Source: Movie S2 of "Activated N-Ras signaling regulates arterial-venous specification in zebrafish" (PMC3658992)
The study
The authors use Cre/loxP transgenic zebrafish to express a constitutively active human N-Ras (hNRASD12) in lmo2-positive blood and endothelial cells, and test what this does to blood and vessel development.

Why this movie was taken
It is the control head view in a set of four live movies (trunk and head, control and hNRASD12-expressing). The embryo is β-actin:LDL-hNRASD12;wild-type at 28 hours post fertilization; it carries the transgene but no Cre, so hNRASD12 should not be switched on. It is a single grayscale panel that looks like transmitted light, with no fluorescent marker visible. The head region of a living embryo is filmed. There are 50 frames; frame interval, total duration and scale are not stated, and no clock or scale bar is visible in the frames supplied.

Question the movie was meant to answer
Is there movement of blood in the head region and heart of this embryo, and if so, where and in what pattern?

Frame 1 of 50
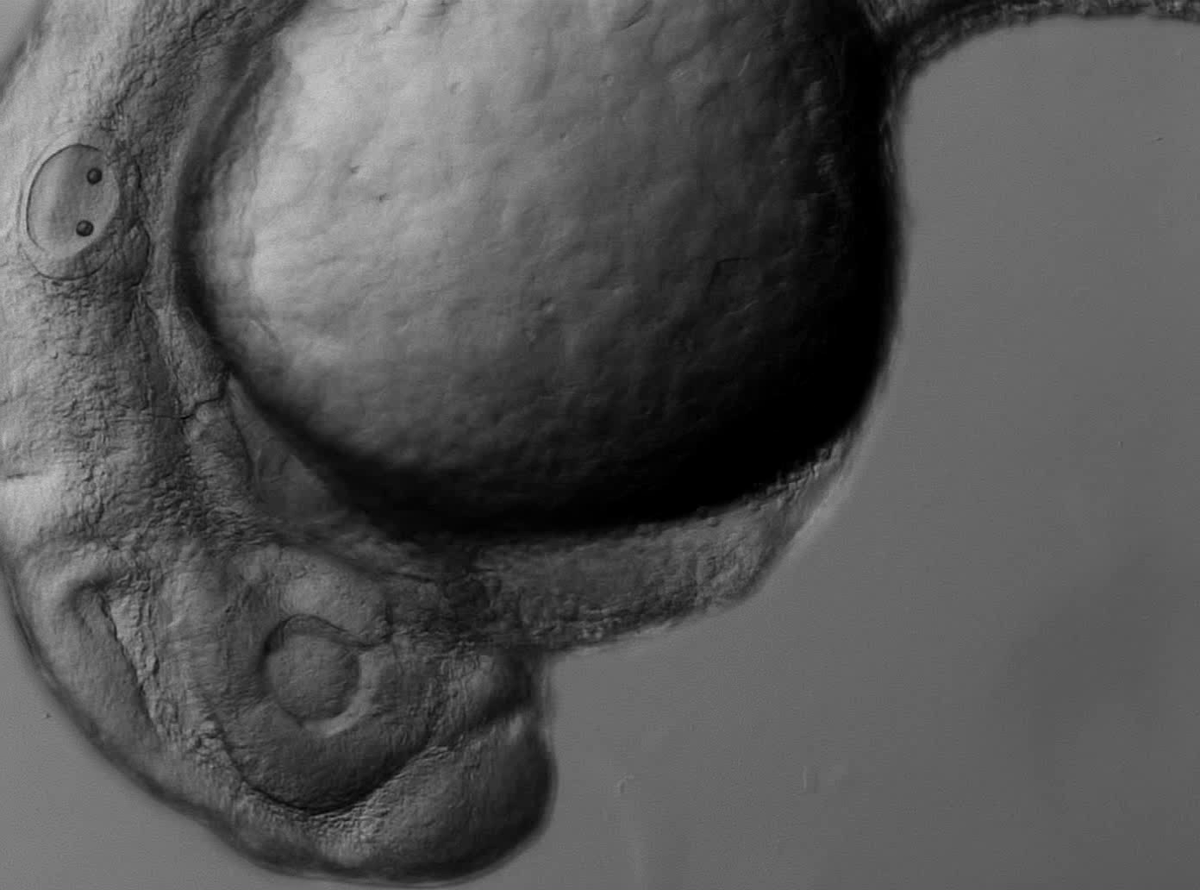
This is the circulatory system of a zebrafish embryo just after its heart has begun to drive blood. At about 28 hours, in normal embryos, the heart is a simple tube between head and yolk. Peristaltic-like contractions draw blood from the common cardinal veins spreading over the yolk and push it through the aortic arches to the head and trunk. The circulating cells are mostly primitive erythrocytes, which arise with endothelium from lmo2-expressing mesoderm. The study asks whether active N-Ras in that lineage disturbs blood and vessels. Without Cre, this embryo should keep hNRASD12 silent and so provide the baseline: does the heart beat, and do blood cells travel through the head and over the yolk?

The embryo looks well formed for its stage. The eye cup holds a rounded lens, the otic vesicle carries two otoliths, and brain folds are visible. The eye shows little pigment, probably because of chemical or genetic suppression. The pericardial region lies along the yolk's head-facing margin, where granular tissue bulges below it; that texture could be hatching gland cells as well as blood. No vessel can be called perfused yet, since unstained blood cells are told from tissue mainly by their motion, which one frame cannot show.

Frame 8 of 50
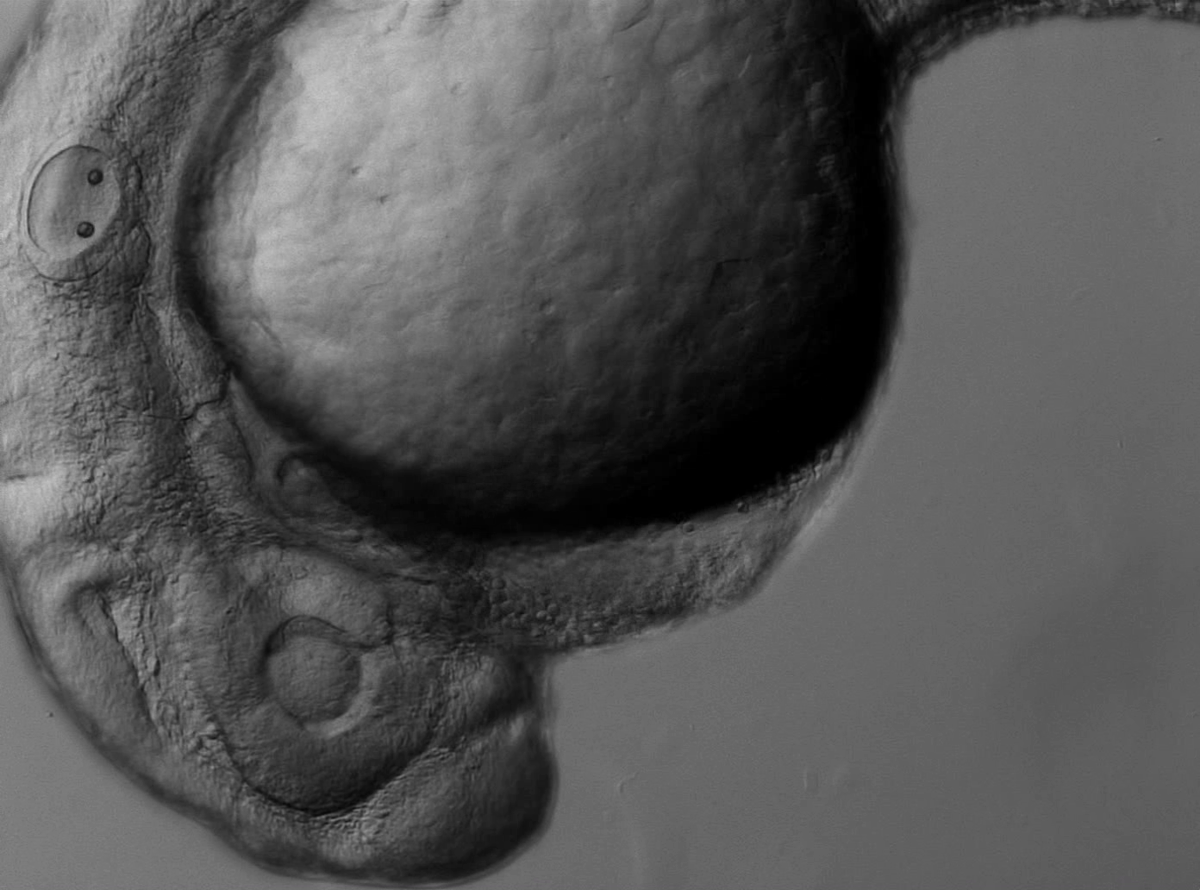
Blood is already flowing, both over the yolk and inside the head. In the space over the yolk, round cells the size of primitive erythrocytes stream steadily toward the passage between eye and yolk, the heart's inflow side. They advance about a third of a cell diameter per frame farther out and about half a diameter near the eye. One isolated cell on the yolk margin can be followed from frame 2 to frame 8, moving about two diameters heartward. Much of the granular texture is therefore blood, as its motion shows.

In the head, single cells travel through a channel between eye and brain, from the forebrain side back toward the rear of the eye. This place and direction suit the primordial midbrain channel, a cranial vein (PMC5405983), so the head is already returning blood.

The heart moves too. In the wedge between yolk and hindbrain, the smooth interior of frames 1 and 2 gains a bent wall at frames 3 and 4 and a rounded loop by frame 5, sharp through frame 8. This shape has not yet reversed, so it is not yet a demonstrated beat.

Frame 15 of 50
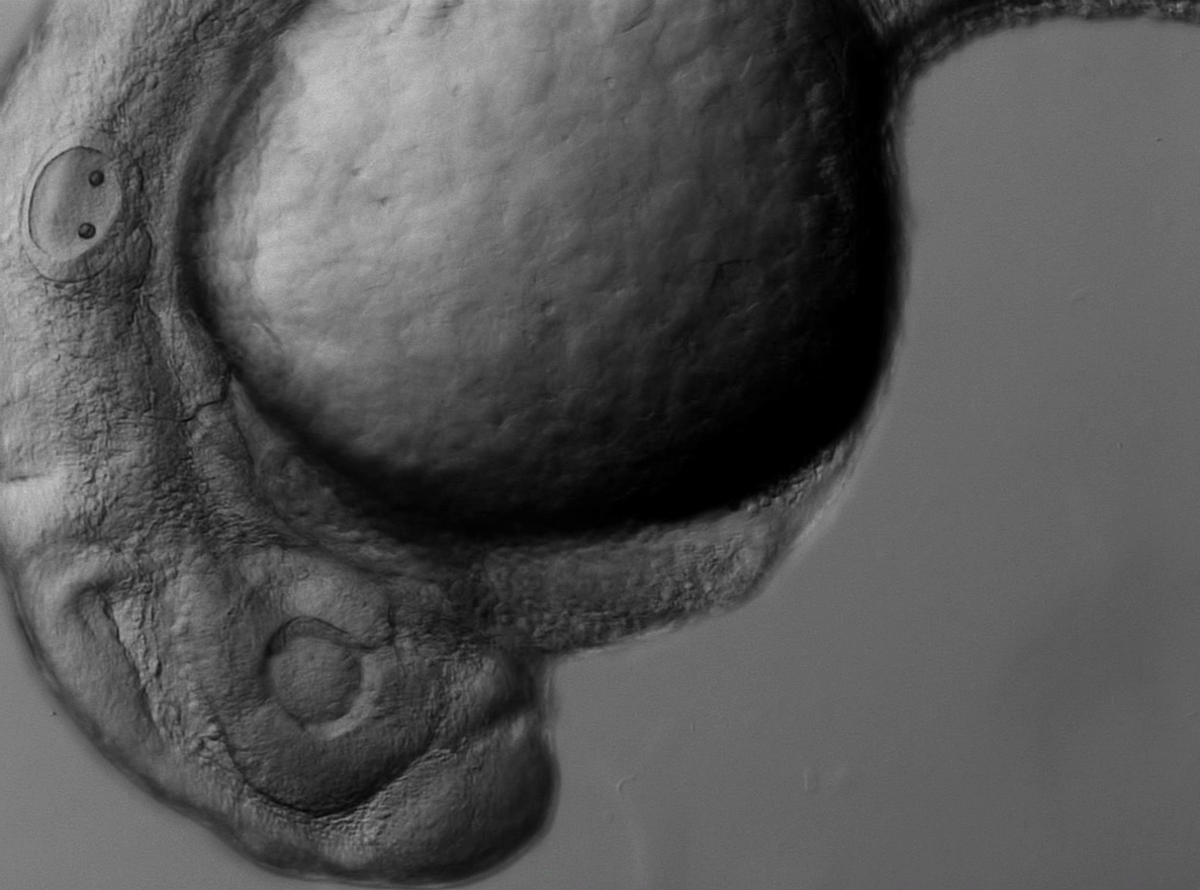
The heart's shape change reverses while blood keeps streaming toward it. The rounded wall behind the eye stays sharp to about frame 10, loosens at frames 11 and 12, and by frames 13 to 15 gives way to cell-sized granularity. Each frame resembles the next, so this is one continuous movement caught at close intervals. The granularity probably marks blood cells filling the tube, although the textured heart wall seen face-on could look similar.

The supply side does not empty. Cells in the space over the yolk continue heartward at an unchanged pace, and cells leaving the yolk margin are followed by others. On the flank of the yolk, faint clumps sweep from the trunk side toward the heart, roughly two cell diameters per frame. This is probably the common cardinal vein, the main return path to the heart at this stage.

In the channel between eye and brain, cells still pass toward the rear of the eye. Most advance about two-thirds of a diameter per frame, but one creeps at about half that pace or less, perhaps touching the wall.

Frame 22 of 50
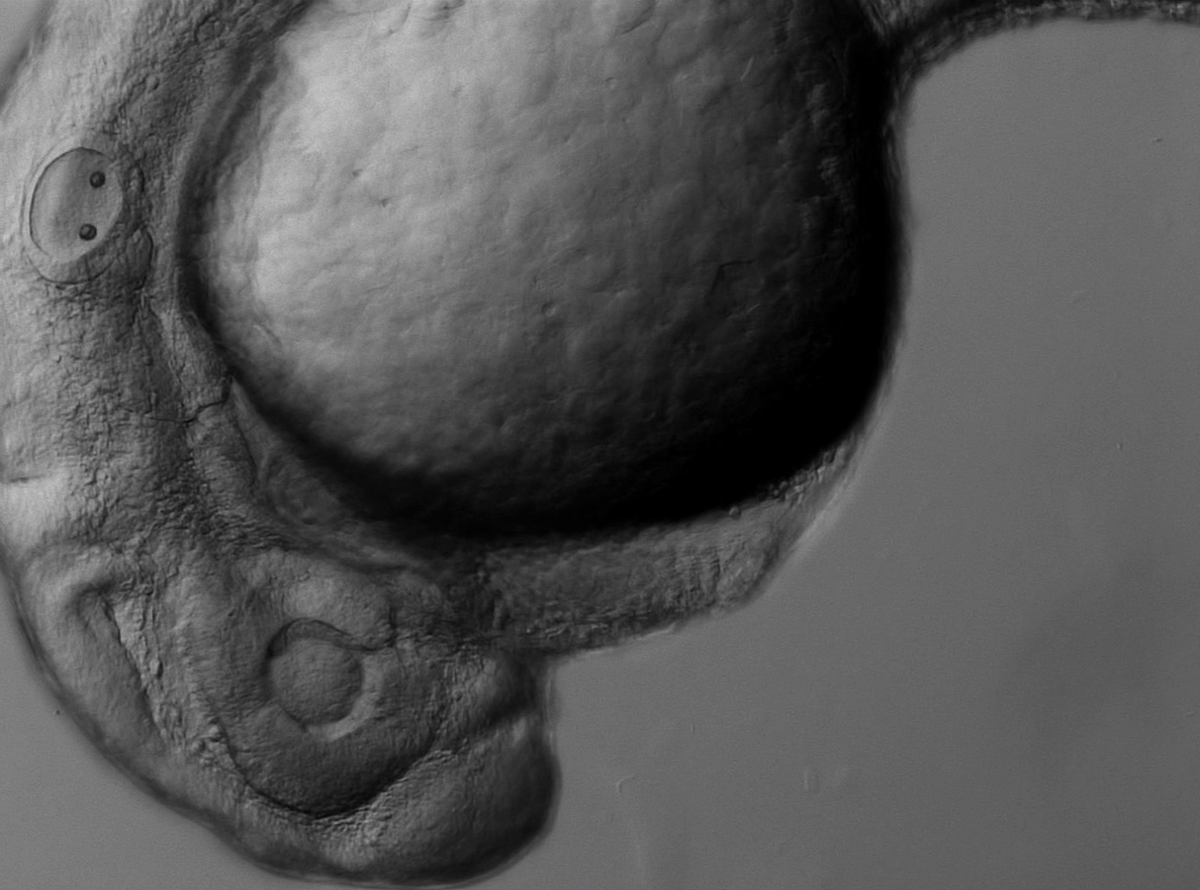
The heart tube is probably contracting and clearing its blood. Behind the eye, the granularity of frames 15 to 17 fades from frame 18, the interior smooths by frames 19 and 20, and by frames 21 and 22 an oval outline with an inner crescent remains. This is a new phase of the cycle, unlike the sharp loop of frame 8. Tissue at the passage beside the eye shifts at about frames 19 to 22, in time with the change, as expected if the inflow end of the heart moves with the beat. Wall motion alone does not prove ejection, so systole remains an inference.

Blood flow is uninterrupted. Cells over the yolk keep moving heartward, and those nearest the eye seem to speed up around frames 20 to 22, which hints at inflow linked to the beat. A round cell on the yolk margin advances steadily toward the heart from frame 15 to frame 21.

In the channel between eye and brain, groups of cells keep passing back toward the rear of the eye, while the slow cell continues at its own pace.

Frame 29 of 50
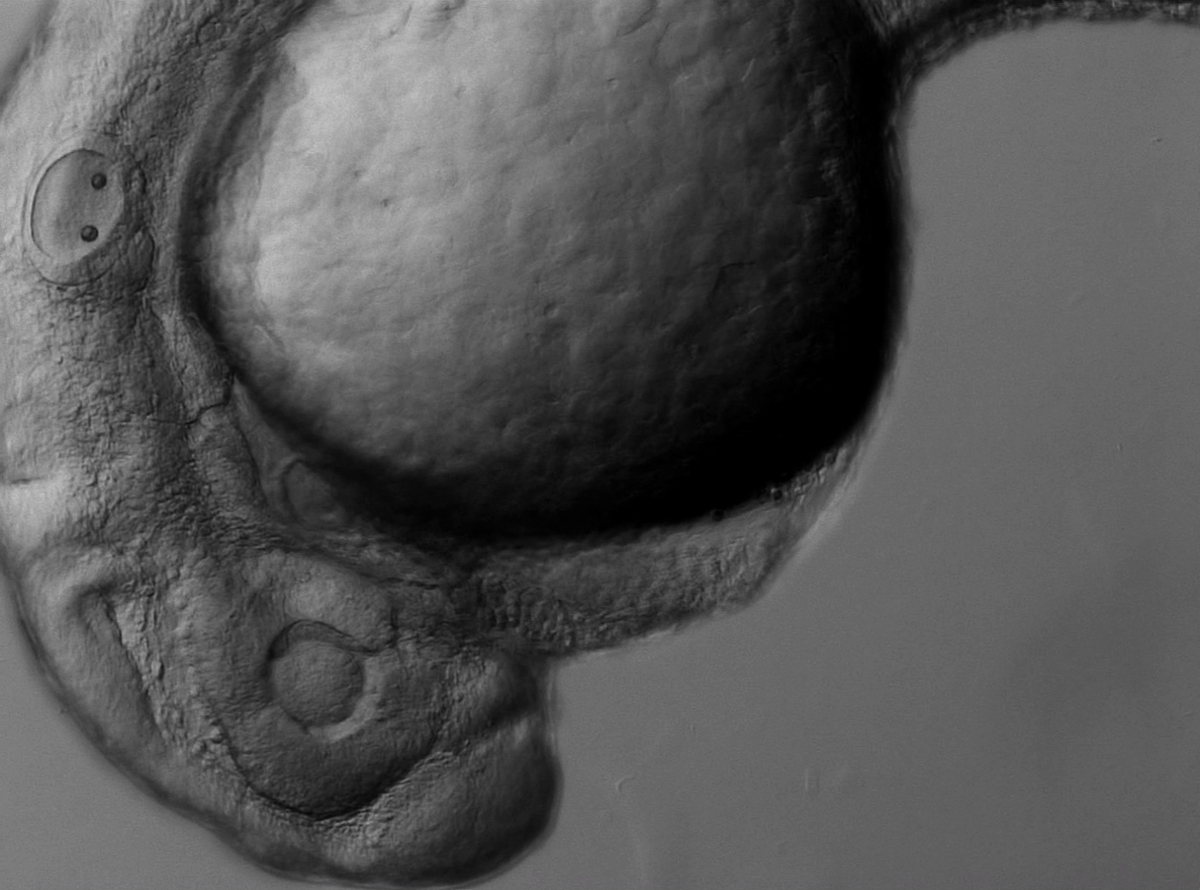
The heart completes one full cycle and starts the next, so a repeated beat is now shown. The oval outline behind the eye persists to frame 24, then gives way abruptly to a smooth, clear interior at frame 25 that closely matches frame 1. A bent wall returns at frames 26 and 27 and becomes a rounded loop at frames 28 and 29, as it did at frames 3 to 5. The cycle from one clear stage to the next takes 24 frames. The steady eye and otic vesicle exclude embryo movement as the cause. The order so far is clear, loop, granular, oval, clear, which suggests that granular frames are the filled state and clear frames the emptied one.

Supply to the heart is continuous. Cells over the yolk move heartward in every frame, and those nearest the eye are still somewhat fast at frames 24 to 27.

In the channel between eye and brain, faster cells overtake the slow one at about frames 21 to 27, so that cell does not block the vessel. Flow through this head vessel is therefore open as well as directional.

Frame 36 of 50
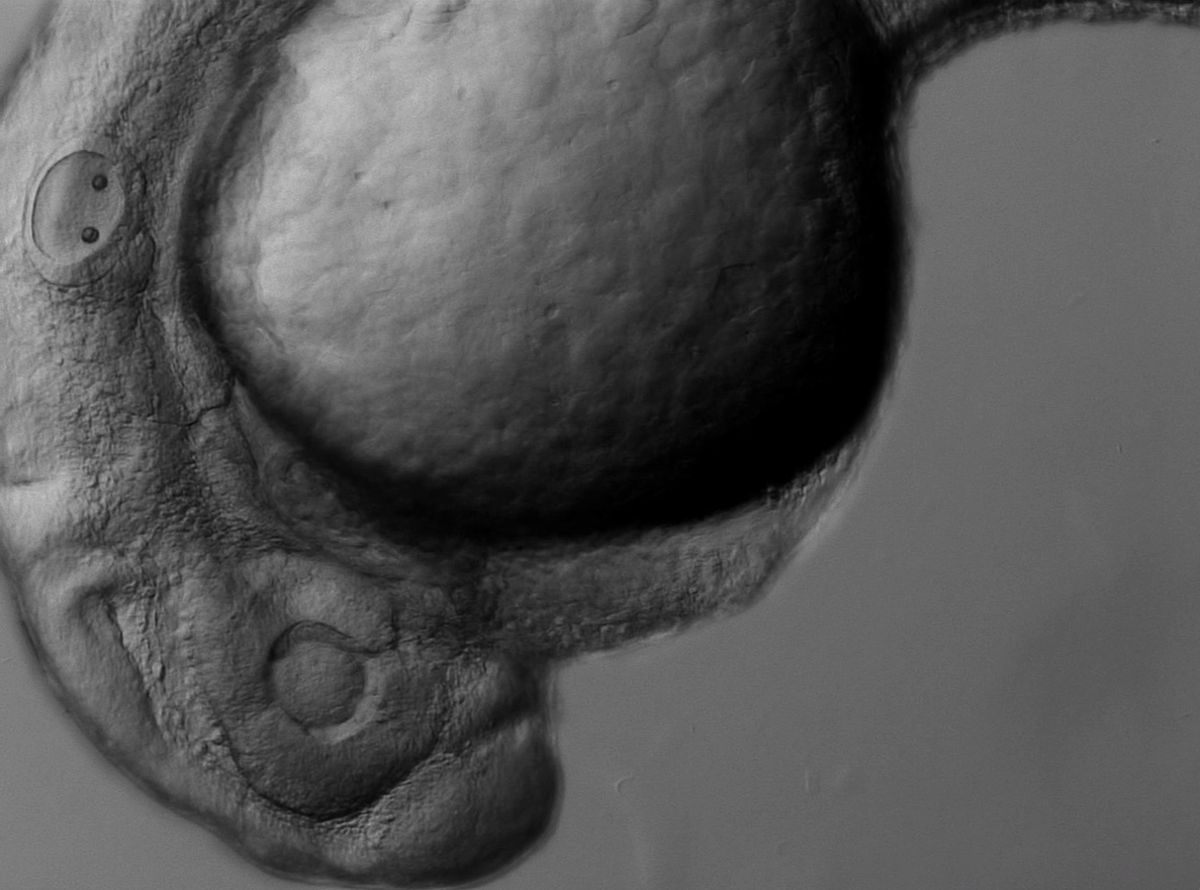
The heart tube is probably filling again, repeating frames 8 to 15. The rounded wall behind the eye is sharpest at frames 30 and 31, loosens by frames 33 and 34, and by frames 35 and 36 is replaced by cell-sized granularity that closely matches frames 15 to 17. This is the second appearance of the loop and the second filling, in the same order and through the same gradual steps. Such smooth repetition means the beat spans many frames and makes undersampling an unlikely explanation.

Blood cells beside the eye keep streaming toward the heart. They look blurred in some frames and sharp in others, but their heartward motion never stops, so clearer rows at frames 33 and 34 are not a new arrival and softer texture at frame 36 is not a loss of cells. The idea that contraction holds up inflow therefore has no support here.

In the channel between eye and brain, new cells enter from the forebrain side and move toward the rear of the eye, some in short trains. The flow is carried by few cells and is uneven, as in a narrow early vessel.

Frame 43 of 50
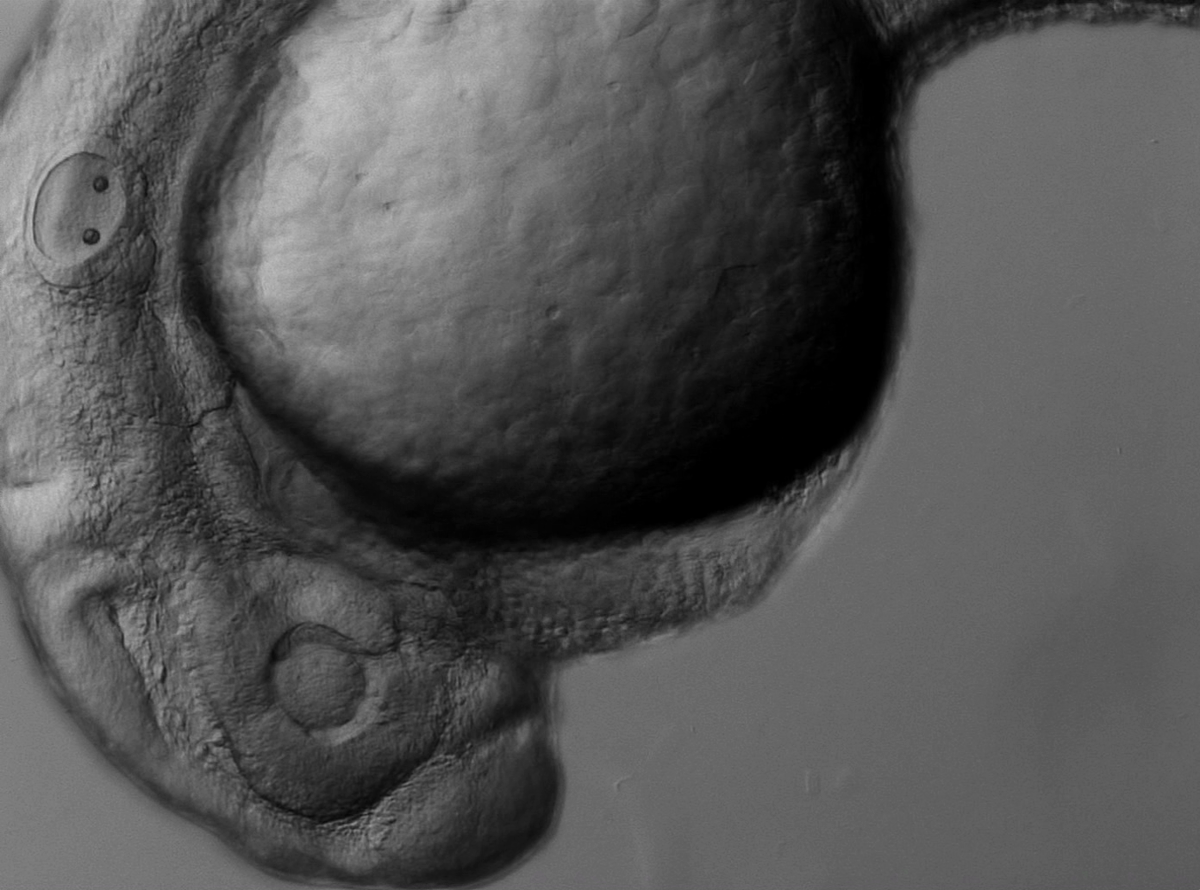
The heart tube is probably contracting for the second time in view. The granularity behind the eye persists at frames 36 and 37, smooths at frames 38 and 39, and leaves an oval outline with an inner crescent at frames 40 to 42, which softens by frame 43. These steps match frames 20 to 24, about 17 to 18 frames earlier, and differ from the rounded loop of frames 28 to 31. Tissue at the passage beside the eye shifts again at about frames 36 to 40, as it did before. Loss of granularity before the interior clears fits blood cells leaving the tube, although no cell can be followed out of it.

Inflow does not stop during this phase. Cells over the yolk go on moving heartward at their usual pace, and those beside the eye may speed up slightly at frames 37 to 39, as they did in the previous contraction. Venous blood is thus not visibly held back.

In the head, several cells pass along the channel between eye and brain toward the rear of the eye, so this return continues through the heart's contraction.

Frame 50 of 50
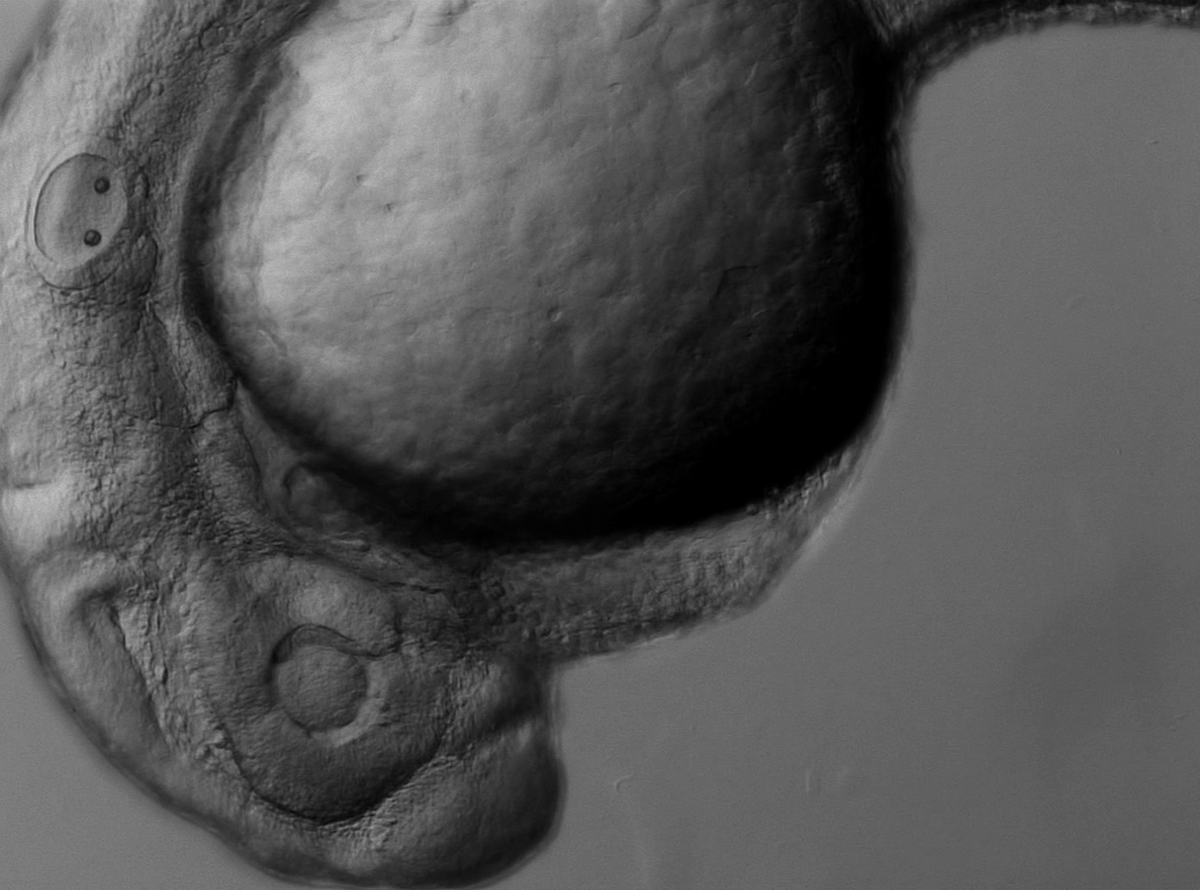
The heart finishes a second cycle and begins a third. Behind the eye, the oval outline gives way at frame 44 to the smooth, clear stage already seen at frames 1 and 25; a bent wall appears at frame 45, and a rounded loop is sharp from frames 47 to 50, matching frames 28 to 31. The clear stages are 24 and then 19 frames apart, so the beat repeats in the same order with a somewhat variable interval. The loop follows the clear stage each time; the granular stage would come next, after the movie ends.

Blood cells beside the eye remain in motion toward the heart to the end, at about the same speed as at the start, and others continue along the channel between eye and brain toward the rear of the eye.

Overall, this Cre-free embryo has a beating heart, steady venous flow over the yolk and blood returning through a head vessel. Individual cells can be followed in the head and on the yolk, but not through the heart itself.

